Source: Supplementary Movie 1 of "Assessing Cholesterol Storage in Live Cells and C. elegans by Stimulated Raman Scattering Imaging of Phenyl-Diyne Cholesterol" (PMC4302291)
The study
The authors make a cholesterol analogue, PhDY-Chol, whose side chain carries a small phenyl-diyne Raman tag, and image it by stimulated Raman scattering (SRS) microscopy in living cells and worms. They compare its uptake, processing and location with what is expected of cholesterol.

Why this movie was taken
To test fast, repeated imaging of the probe in living Chinese hamster ovary (CHO) cells. In the paper's standard protocol, cells are kept in lipoprotein-deficient medium and then given 50 µM PhDY-Chol for 16 to 24 h; the caption does not restate the dose. Single greyscale panel, no fluorescent marker: brightness is the SRS signal, presumably at the tag's C≡C vibration (2,254 cm⁻¹), so brighter means more probe, over a weak non-specific background. Scan speed 6.4 µs per pixel, 360 x 360 pixels, which implies roughly 0.8 s per frame if there is no dead time; no clock is printed. Scale bar 10 µm.

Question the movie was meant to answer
How is the PhDY-Chol signal distributed in living cells, and what, if anything, changes in it over time?

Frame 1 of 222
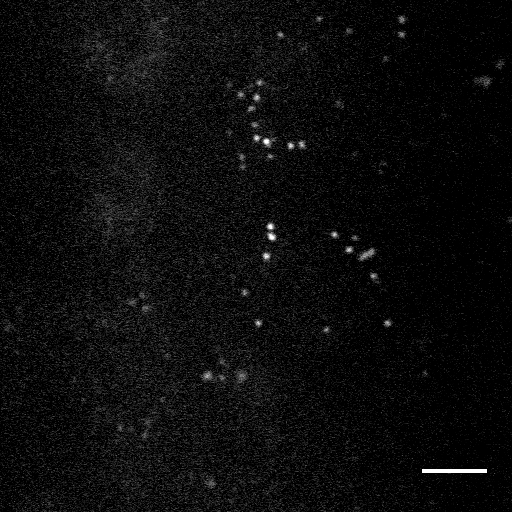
Cultured CHO cells are handling an excess of a cholesterol look-alike, and at this moment much of the detectable probe is concentrated in compact stores. In mammalian cells, incoming sterol exchanges among the plasma membrane, endosomes and ER. ER cholesterol above need is esterified by ACAT, and the oily esters collect in lipid droplets, which keeps free sterol from overloading membranes. The experiment asks whether PhDY-Chol follows this route, and whether its stores can be followed quickly in living cells.

Several dozen puncta, mostly about 1 µm across, stand out from a weak haze. The authors' caption calls them lipid droplets, and their compact form fits droplets packed with esterified probe. Acidic late endosomes or lysosomes holding unesterified probe could look similar, and this frame alone cannot separate them. Plasma membranes are not outlined, probably because a thin bilayer puts too few tags in the focal volume, so membrane probe may be present but undetected. Some haze and puncta partly ring signal-poor areas that are probably nuclei, though cell borders are invisible. One elongated body, nearly 3 µm long, is probably touching droplets or a tubular compartment; its few scan lines take only tens of milliseconds, too brief for ordinary motor transport to smear it. Movement cannot be judged yet.

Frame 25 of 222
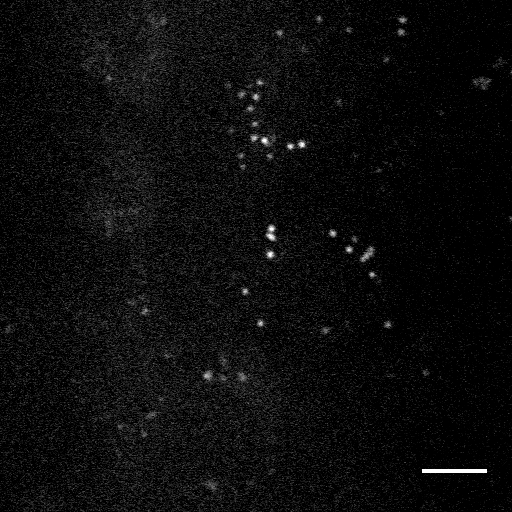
Over roughly 20 s, if frames run without dead time, the cells keep their sterol stores nearly in place: most puncta can be matched one to one, with no clear growth, loss or transfer of probe. Esterification and ester breakdown usually alter droplets over minutes to hours, so steady stores are expected here.

The stores do jostle. In the bright trio, the lowest punctum creeps about 0.6 µm and the upper two close from about 1.6 to 1.2 µm without merging, while others barely shift, so stage drift alone cannot explain it. Microtubule motors typically carry cargo at around 1 µm/s; these submicron displacements better fit confined jiggling in crowded cytoplasm, probably with organelle tethering.

The elongated body now looks beaded and has pivoted, favouring a chain of touching stores over a smooth tubule. Two members of a dim cluster fade, probably by leaving focus rather than losing probe. Droplets and endolysosomes remain unresolved.

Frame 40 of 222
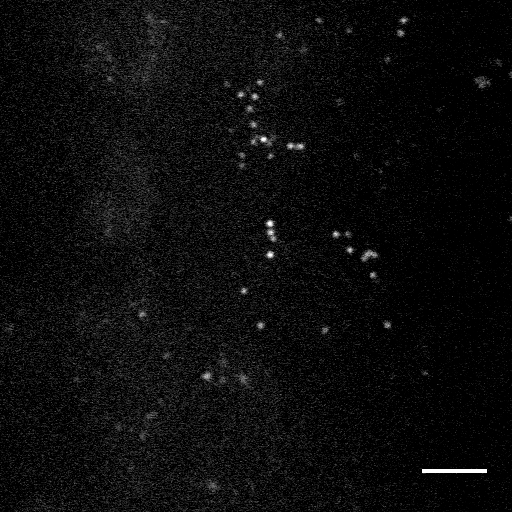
The cells are rearranging preformed sterol stores, with no clear gain or loss of probe over roughly 12 s. The apparent trio from the earlier notes contains at least four stores: its middle member gradually resolves into two about 1 µm apart, while the uppermost shifts about 0.8 µm away from the lowest. Touching stores that separate again are in contact or overlapping in projection, not fused. Droplet fission is possible, but the middle body was already elongated at the start.

The nearby chain bends from a straight rod into a small arch, so its beads seem flexibly linked, by tethers or a shared membrane. One dim store beside it travels about 1.2 µm toward a brighter neighbour, mostly in the last few seconds. That short directed step could be motor-driven or a pull from a moving organelle, and it qualifies the earlier picture of purely confined jiggling. Isolated stores nearby hardly move, so forces act locally. Droplets and endolysosomes could both behave this way.

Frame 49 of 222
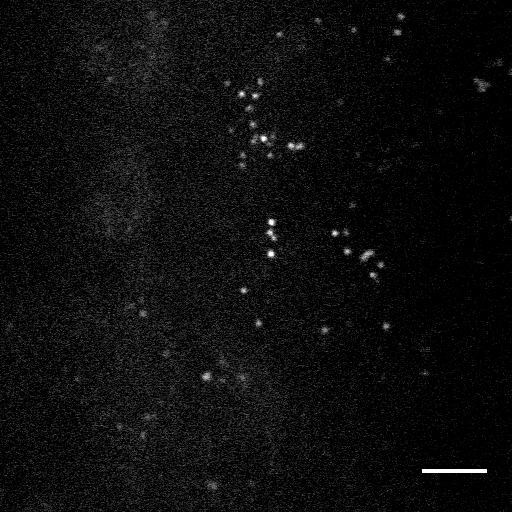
The cells now let one store leave the arched chain, about 7 s after the last note. Its outer member draws away within the first 2 to 3 s, then creeps on more slowly, covering nearly 2 µm in all and stopping short of the next store down, while the remaining two beads stay together as a short rod. The link was therefore releasable, which weakens my earlier idea of a continuous shared membrane and favours adhering droplets. Scission of an endolysosomal tubule could look similar. The average speed, near 0.25 µm/s, could reflect motor pulling against tethers or drag from a moving organelle.

The dim store that had stepped toward its neighbour keeps its spacing, so that move was a short run that stalled. The bright group of four barely shifts. A faint punctum appears above the chain late on, probably entering focus, since total probe shows no clear change.

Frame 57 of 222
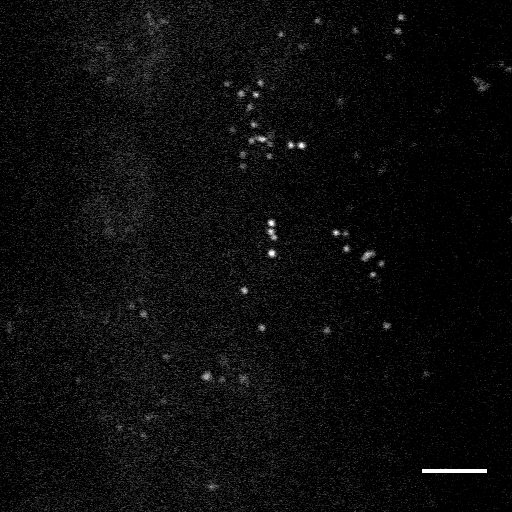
The cells move a solitary store while most of its neighbours stay put. A punctum below the bright group of four is nearly still for about 4 s, then shifts about 0.7 µm within roughly 1.6 s and pauses. A brief motor pull or the nudge of an unseen organelle would fit. The next isolated store up scarcely moves, so stage drift cannot explain the step. It also means isolation does not imply immobility: a store is probably held until it is tugged or released.

In the touching pair beside the crowded cluster, centre-to-centre spacing grows from about 1.3 to 1.6 µm and a clear gap opens, so these too were adjacent bodies rather than merged ones. The cluster's brightest member becomes elongated and dimmer late on, perhaps by tilting out of focus or resolving into two stores.

The bead that left the chain stays detached. The faint punctum above it has faded again, supporting a focus effect over probe gain. Overall storage appears unchanged.

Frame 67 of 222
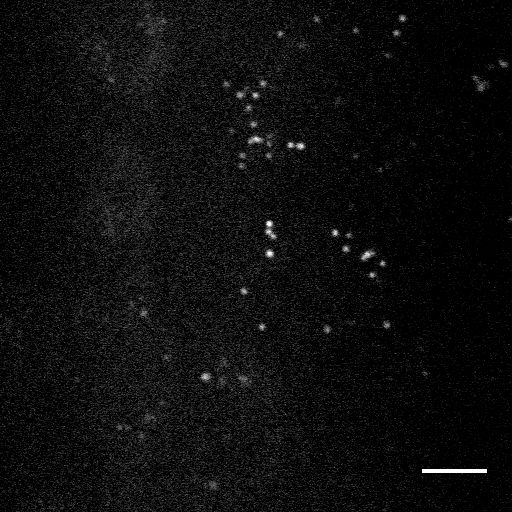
The cells hold their sterol stores in loose local groupings over roughly 8 s, with contacts loosening and tightening again but no clear gain or loss of probe. The dim store that had run toward its brighter neighbour now backs away, widening their spacing from about 1.5 to 2.1 µm, nearly all within about 4 s in the first half, and then holds. Its approach therefore did not lead to lasting docking or fusion. Opposing motors could reverse it, as could relaxation of a stretched tether or a moving organelle.

The bright group of four drifts sideways by about 0.3 µm, largely keeping its formation, while an isolated store below it hardly moves. That fits a shared patch of cytoplasm or scaffold carrying the group. In the crowded cluster, the elongated bright body shifts about 0.8 µm, mainly early, up against a dimmer member and then rocks, favouring tilting, adjacent stores over fusion. The separated pair narrows slightly, so its gap fluctuates, and the chain's detached bead has not rejoined.

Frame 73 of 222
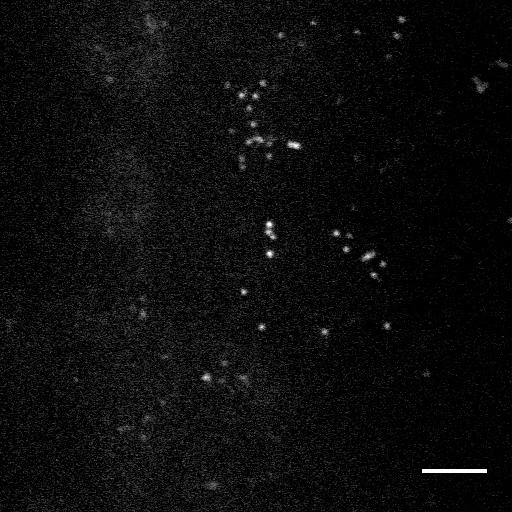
Contacts between sterol stores stay reversible: over about 5 s, the cells pull one pair back together while stores in the neighbouring cluster spread apart. The pair beside the cluster holds at about 1.6 µm for roughly 3 s, then closes to about 0.9 µm in the last 1.6 s, mainly because the brighter outer store moves inward. The result is an elongated body, as expected for stores touching or overlapping rather than one rounded, fused droplet. A recoiling tether, a brief motor pull or an unseen organelle's push could do this.

In the cluster, the elongated bright body spreads into two lobes roughly 1.5 µm apart, strengthening the case that it was two stores in contact. Farther up, a solitary store waits, steps about 0.8 µm midway and stops, while its neighbour barely moves. The bright group of four hardly changes, and the dim store that backed away has not docked again. Overall storage shows no clear gain or loss.

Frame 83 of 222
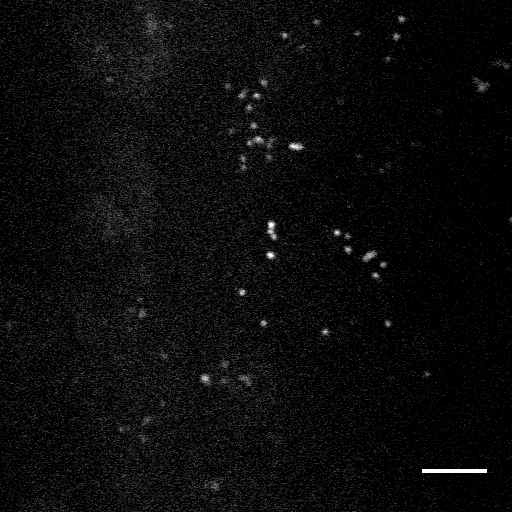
The cells again hold most sterol stores in place while letting a few slip in short steps. Below the bright group of four, a solitary store, probably the one that stepped near frame 57, waits about 2.5 s, jumps roughly 0.7 µm within 1.6 s, then stays put. Its neighbour barely follows. A pause, step and pause fits intermittent motor pulling or release from a tether, although a passing organelle could also push it. Farther up, two neighbouring stores shift about 0.6 µm in the same direction while others nearby hardly move, suggesting they share a moving patch of cytoplasm or cytoskeleton.

The pair that closed beside the crowded cluster stays together for about 8 s and turns slightly, yet remains elongated. Liquid droplets that coalesce usually round up within seconds, so this favours contact without fusion, though ester-rich droplets could relax slowly. The chain's detached bead has not rejoined. Total stored probe shows no clear change.

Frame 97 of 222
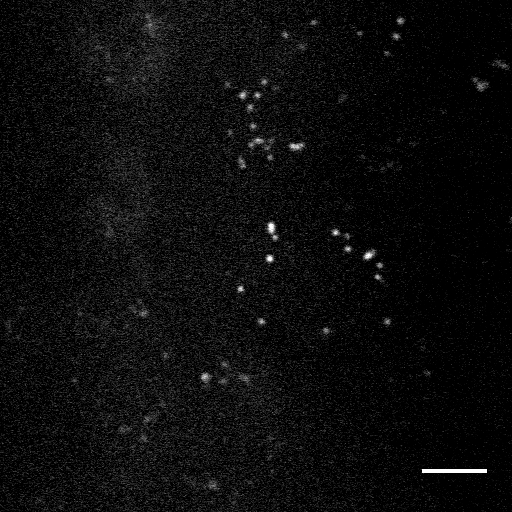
The cells keep storing sterol in discrete bodies that touch, part and move independently. The pair beside the crowded cluster, which closed earlier, separates again into two lobes about 1.2 µm apart, supporting the view that those stores adhered without fusing. The upper two members of the bright group of four now do the opposite, drawing into one elongated body after about 7 s. Overlap or early fusion could look the same; if the body stays elongated or splits again, contact is likelier.

The group's lowest store is nearly still for 4 s, jumps almost 1 µm away from its neighbours within 1.6 s, then slips back about 0.4 µm. That partial recoil suggests a brief motor pull against an elastic tether or cytoskeletal mesh. The solitary store below had already stepped about 0.7 µm, at the very start, so one shared push is unlikely.

The chain's remaining rod brightens, probably through focus or bead overlap, as total stored probe shows no clear rise.

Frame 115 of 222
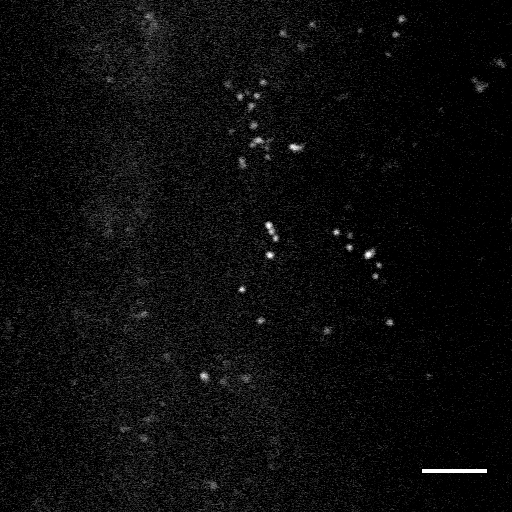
The cells have not fused the two sterol stores that drew together at the top of the bright group of four. Over about 15 s, if frames run without dead time, the elongated body resolves, becoming uneven within about 5 s and a row of three beads about 2 s later. The upper two are now about 1 µm apart and stay in line to the end. Reversible contact or overlap is therefore likelier than the early fusion I left open; tethers or a shared cytoskeletal support could hold the row.

The group's lowest store slips back another 0.5 µm toward the others, continuing its recoil, while the isolated store below barely moves. The pair beside the crowded cluster partly closes again.

Elsewhere, in a hazy, probably perinuclear patch of another cell, dim puncta that were loosely spaced early in the movie now form a compact group with roughly twice the detectable signal it had at the start. A punctum about 11 µm away has not brightened, so the gain is local: clustering, or the group drifting into focus, would fit. Total stored probe shows no clear change.

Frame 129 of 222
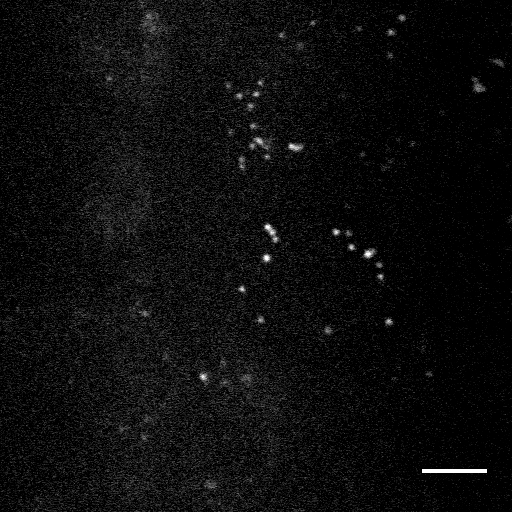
The cells leave most sterol stores in place for about 11 s, if frames run without dead time, but pull again on the lowest store of the bright group of four. It holds still for about 9 s, then steps roughly 0.6 µm away from the row of three within 1.6 s. Having jumped outward and slipped back before, it now looks repeatedly tugged and released, probably by intermittent motors, though a neighbouring organelle could also push it. The solitary store below hardly moves, so the force is local.

The row of three bends slightly but stays together, supporting a flexible linkage rather than fusion.

The store just below the chain's detached bead creeps about 0.8 µm sideways over roughly 7 s and then stops, more like slow drag than a motor run. Near the top of the field, the middle of three spaced stores shifts about 0.8 µm in the first 4 s and then holds. The pair beside the cluster stays in contact without rounding up, and total stored probe shows no clear change.

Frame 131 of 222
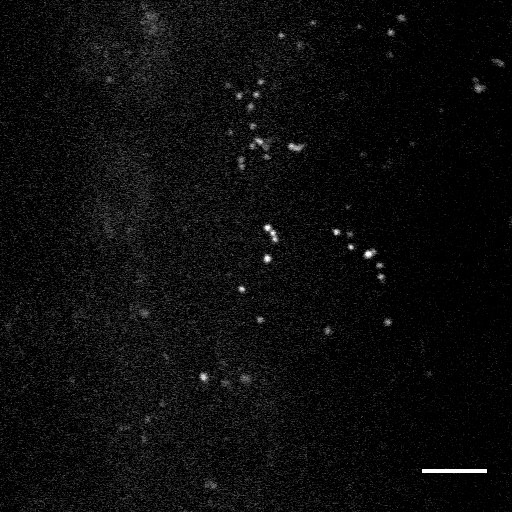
The cells do not visibly rearrange their sterol stores over these roughly 1.6 s. Nearly every punctum stays within about 0.3 µm of its starting place, which is no more than the jitter between single frames, and total stored probe is unchanged. This is far too short for esterification or ester breakdown to alter a store measurably.

The pause does bear on the last step. The lowest store of the bright group of four, having just been pulled away from the row of three, wobbles by about 0.3 µm but keeps most of its new distance. It does not recoil at once, so it was probably still held, by an engaged motor or new tether, or had settled in crowded cytoplasm. The row of three and the pair beside the crowded cluster stay in contact without rounding up. Several dim puncta strengthen or weaken, but near the noise level, so this is no evidence of probe moving between stores.

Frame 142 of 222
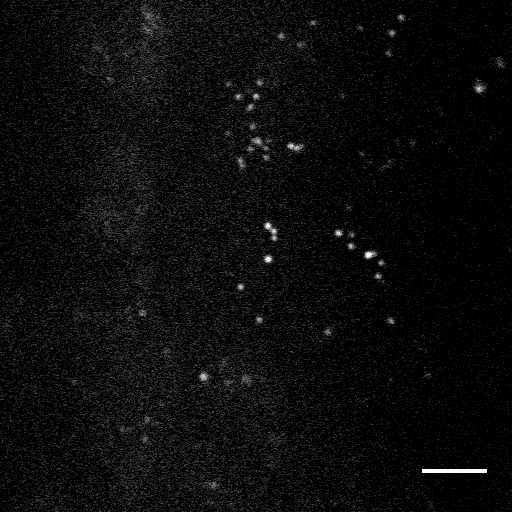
At the far edge, the cells' dim clump of touching sterol stores changes abruptly over these roughly 9 s: one member nearly doubles its peak brightness within about 3 s and becomes a compact body. Summed signal across the clump rises by more than a quarter, so packing the same visible probe into less area does not explain it. Real loading by esterification would take minutes to hours, so a store rising into focus is likelier. Later the body partly dims and loses its separate outline from a small companion, as tilting or focus change would also produce.

Most other stores stay in place. The lowest store of the bright group of four remains about 3.3 µm from the nearest bead of the row of three, without the slip-back that followed its earlier jump. It has probably been re-tethered or has settled in crowded cytoplasm; a stalled motor could also hold it. The chain's detached bead and the store below it each shift about 0.4 µm in different directions, so no common drift moves them. The pair beside the crowded cluster resolves into touching lobes about 1.1 µm apart, again favouring adhesion over fusion.

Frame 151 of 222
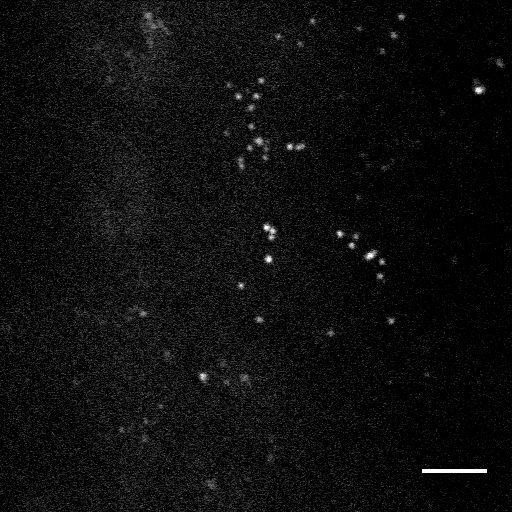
The cells keep nearly all their sterol stores in place for about 7 s, if frames run without dead time, while touching stores hinge and part. The row of three folds late, with its end beads closing from about 2.2 to 1.7 µm apart, yet all three remain distinct, as expected of flexibly tethered bodies. The store pulled away from this row has not slipped back, supporting renewed anchoring or a crowded pocket.

The pair beside the crowded cluster opens from about 1.1 to 1.5 µm in the last second or two, another release without fusion. Near the top of the field, the lowest of three spaced stores creeps about 0.8 µm sideways, while its upper neighbours barely follow. Local drag or a weak motor pull would fit.

The far-edge store that blurred last time is compact and bright again within a frame and stays so, so fusion there is unlikely and a focus change better explains it. The group in the hazy patch now holds nearly three times its starting signal, still a local gain. Total stored probe shows no clear change.

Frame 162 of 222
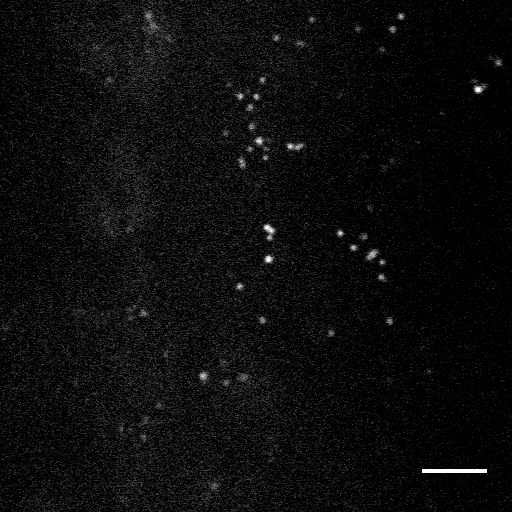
The cells keep most sterol stores anchored for roughly 9 s, if frames run without dead time, while moving a few in directed runs. A faint punctum above the chain travels about 2.1 µm within two frames early on and then stops. It is caught midway in the frame between, so this is probably one store moving at about 1.2 µm/s, a speed expected of microtubule motors, rather than two stores changing focus.

The dim store that earlier approached its brighter neighbour, then backed off, moves about another 1.5 µm away, mostly in the last 4 to 5 s and still under way at the end. At about 0.3 µm/s it is slower, as a motor pulling against drag or tethers might be. Its contact with the neighbour was transient. Near the top of the field, the middle of three spaced stores shifts about 0.8 µm toward the uppermost, which stays put, so the pull is local.

The pair beside the crowded cluster narrows slightly into a shallow arch whose outer part looks double, so it probably contains three adhering stores. The row's upper two overlap more, without proven fusion. Total stored probe shows no clear change.

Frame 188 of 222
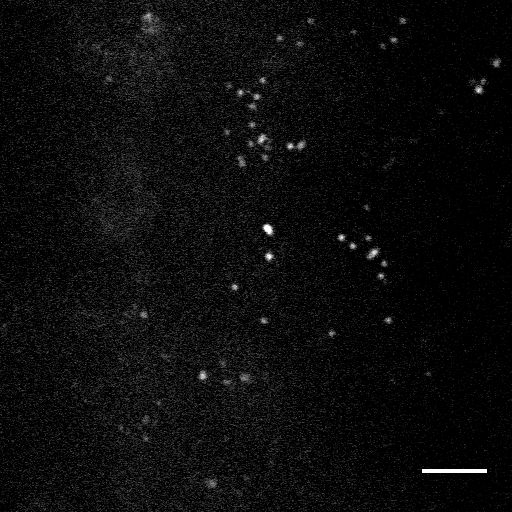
The cells draw the row of three stores into one compact, very bright body, the strongest candidate for fusion so far. Over roughly 20 s, if frames run without dead time, the row shortens in the first 7 s, loses its separate outlines by about 11 s, and stays joined. Its summed signal does not rise, so the same probe is packed into less area. The body remains about one and a half times as long as wide, so tight adhesion or stacking is as plausible as slow coalescence; droplets very rich in cholesteryl ester can be liquid-crystalline at body temperature (PMC9938224) and might round up slowly. The store below shifts only about 0.4 µm.

The dim store finishes its run, moving a further 0.9 µm in about 6 s and halting beside the chain's rod, without touching it. Near the top of the field, the middle of three spaced stores reverses, travelling about 2.3 µm away from the uppermost in roughly 4 s, then slipping back about 0.8 µm beside the lowest. Opposing motors or tether recoil would fit. The body beside the crowded cluster reopens, and the cluster's brightest member becomes two-lobed. Total stored probe shows no clear change.

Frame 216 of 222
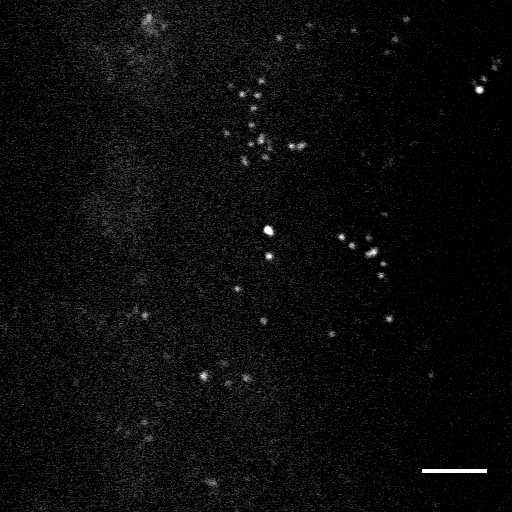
The cells keep the former row of three as one compact, very bright body for roughly 23 s more, if frames run without dead time, making this the longest-lasting join so far. It still does not round up, staying about 1.4 times as long as wide, so tight adhesion or stacking remains as likely as slow fusion, and its near-saturated signal could hide a gap between stores. The store below stays about 4 µm away, apparently anchored.

A faint punctum above the chain runs again, covering about 2.2 µm in roughly 2.5 s. It is caught at positions in between, so a motor-driven store fits better than two focus changes. Near the top of the field, the middle of three spaced stores moves about 0.9 µm out, holds for several seconds, then returns just as the lowest steps about 1.2 µm the opposite way. Release of a shared tether or track could link the two, though coincidence is possible.

Near the far edge, one store dims and blurs while another, about 5 µm away, brightens. Refocusing is likelier than probe transfer, since total stored probe shows no clear change.

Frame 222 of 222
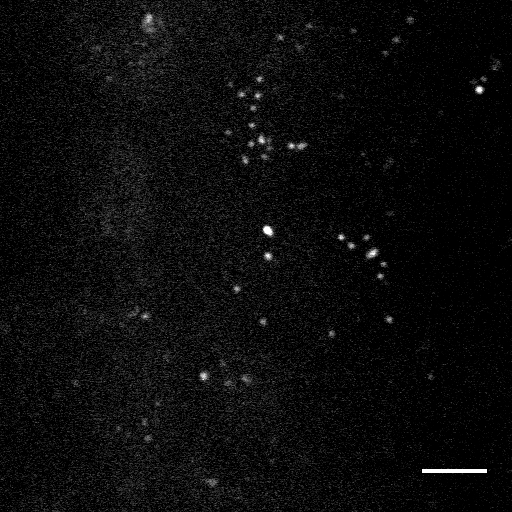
The cells keep their sterol stores almost unchanged for these last 5 s, if frames run without dead time. The compact body formed from the row of three remains elongated and about 4 µm from the store below, so fusion there is still unproven. The body beside the crowded cluster stays two-lobed, with its lobes about 1.5 µm apart. Near the top of the field, the uppermost of three spaced stores creeps about 0.5 µm while the middle one barely follows, another weak local pull or drag.

Over the whole movie, roughly 3 min, the cells hold detectable probe in discrete stores that are mostly tethered, occasionally tugged or run a few microns, and often reversibly in contact. Total probe changes by only a few percent, as expected if esterification and ester breakdown take minutes to hours. Locally it is less even: the group in the hazy patch ends more than three times brighter than it began and the far-edge clump nearly twice, while several stores near the top fade by a third or more. Gains and losses side by side suit stores moving through focus, though clustering may add to the gains. Lipid droplets fit best, but endolysosomes remain possible without a second marker.

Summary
Cells normally esterify excess cholesterol in the ER and pack the esters into lipid droplets, sparing their membranes from free sterol. These CHO cells hold much of the detectable PhDY-Chol in several dozen compact stores, consistent with that route. Over roughly 3 min (0.83 s per frame, no dead time), they keep most stores within a micron or two of where they began, probably through tethering and crowded cytoplasm, while tugging some in short steps and sending a few on runs of about 2 µm.

The stores touch and part: one bead leaves its chain by about 35 s, and a pair beside the crowded cluster repeatedly closes and reopens. The lowest store of the bright group of four jumps almost 1 µm at about 73 s, slips back, is pulled out again at about 105 s and then stays. The three stores above it, a distinct row at 95 s, fold by 125 s and form one compact body by about 145 s that persists to the end. Total probe changes by only a few percent, although individual places brighten or fade.

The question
The movie answers the question partly. PhDY-Chol signal lies mainly in discrete puncta, about 1 µm across, above a weak haze that partly rings probable nuclei, with no outlined plasma membrane (frame 1). Much the same stores are recognisable at frames 57, 115, 151 and 222, so the distribution is stable over minutes. What changes is position, contact and local brightness: the row of three (frames 115, 151) becomes one body (frame 222), a member of a far-edge clump brightens sharply (frames 131 to 135), and a group in a hazy patch brightens slowly throughout. Uptake, esterification and turnover cannot be judged over 3 min. The authors' caption identifies the stores as lipid droplets, which fits best; the movie itself, without a marker or an off-resonance frame, does not exclude endolysosomes.

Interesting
1. Three stores become one compact body and stay joined for about 40 s, whereas other contacts reopen. Their summed signal does not rise, so the same probe is packed more tightly. This could be slow coalescence or tight adhesion; I am unsure, because the body stays elongated and is nearly saturated. Droplets very rich in cholesteryl ester can be liquid-crystalline at 37 °C (PMC9938224), which might slow rounding. Unsaturated z-stacks with a droplet-coat marker such as perilipin-2 would show whether boundaries persist.

2. One store jumps, recoils, is pulled again and then holds while its neighbours barely move, and a faint store twice covers about 2 µm at around 1 µm/s. Intermittent motor pulling against elastic tethers is likely, with moderate confidence; in COS1 cells, lipid droplets are moved by kinesin-1 and dynein (PMC4976208). Faster tracking with labelled microtubules and ER, with and without low-dose nocodazole or dynein inhibition, would test it.

3. In a hazy patch at the edge of the store-rich area, loosely spaced dim puncta draw into a group 2 to 3 µm across whose signal rises more than threefold between frames 1 and 222, while a punctum about 11 µm away does not brighten. Droplets may be clustering there, or an endolysosome gathering probe, but confidence is low because a local shift in focus is equally plausible, and several stores near the top of the field fade meanwhile. Repeated z-stacks on and off the alkyne resonance, with LysoTracker and a droplet dye, would decide.

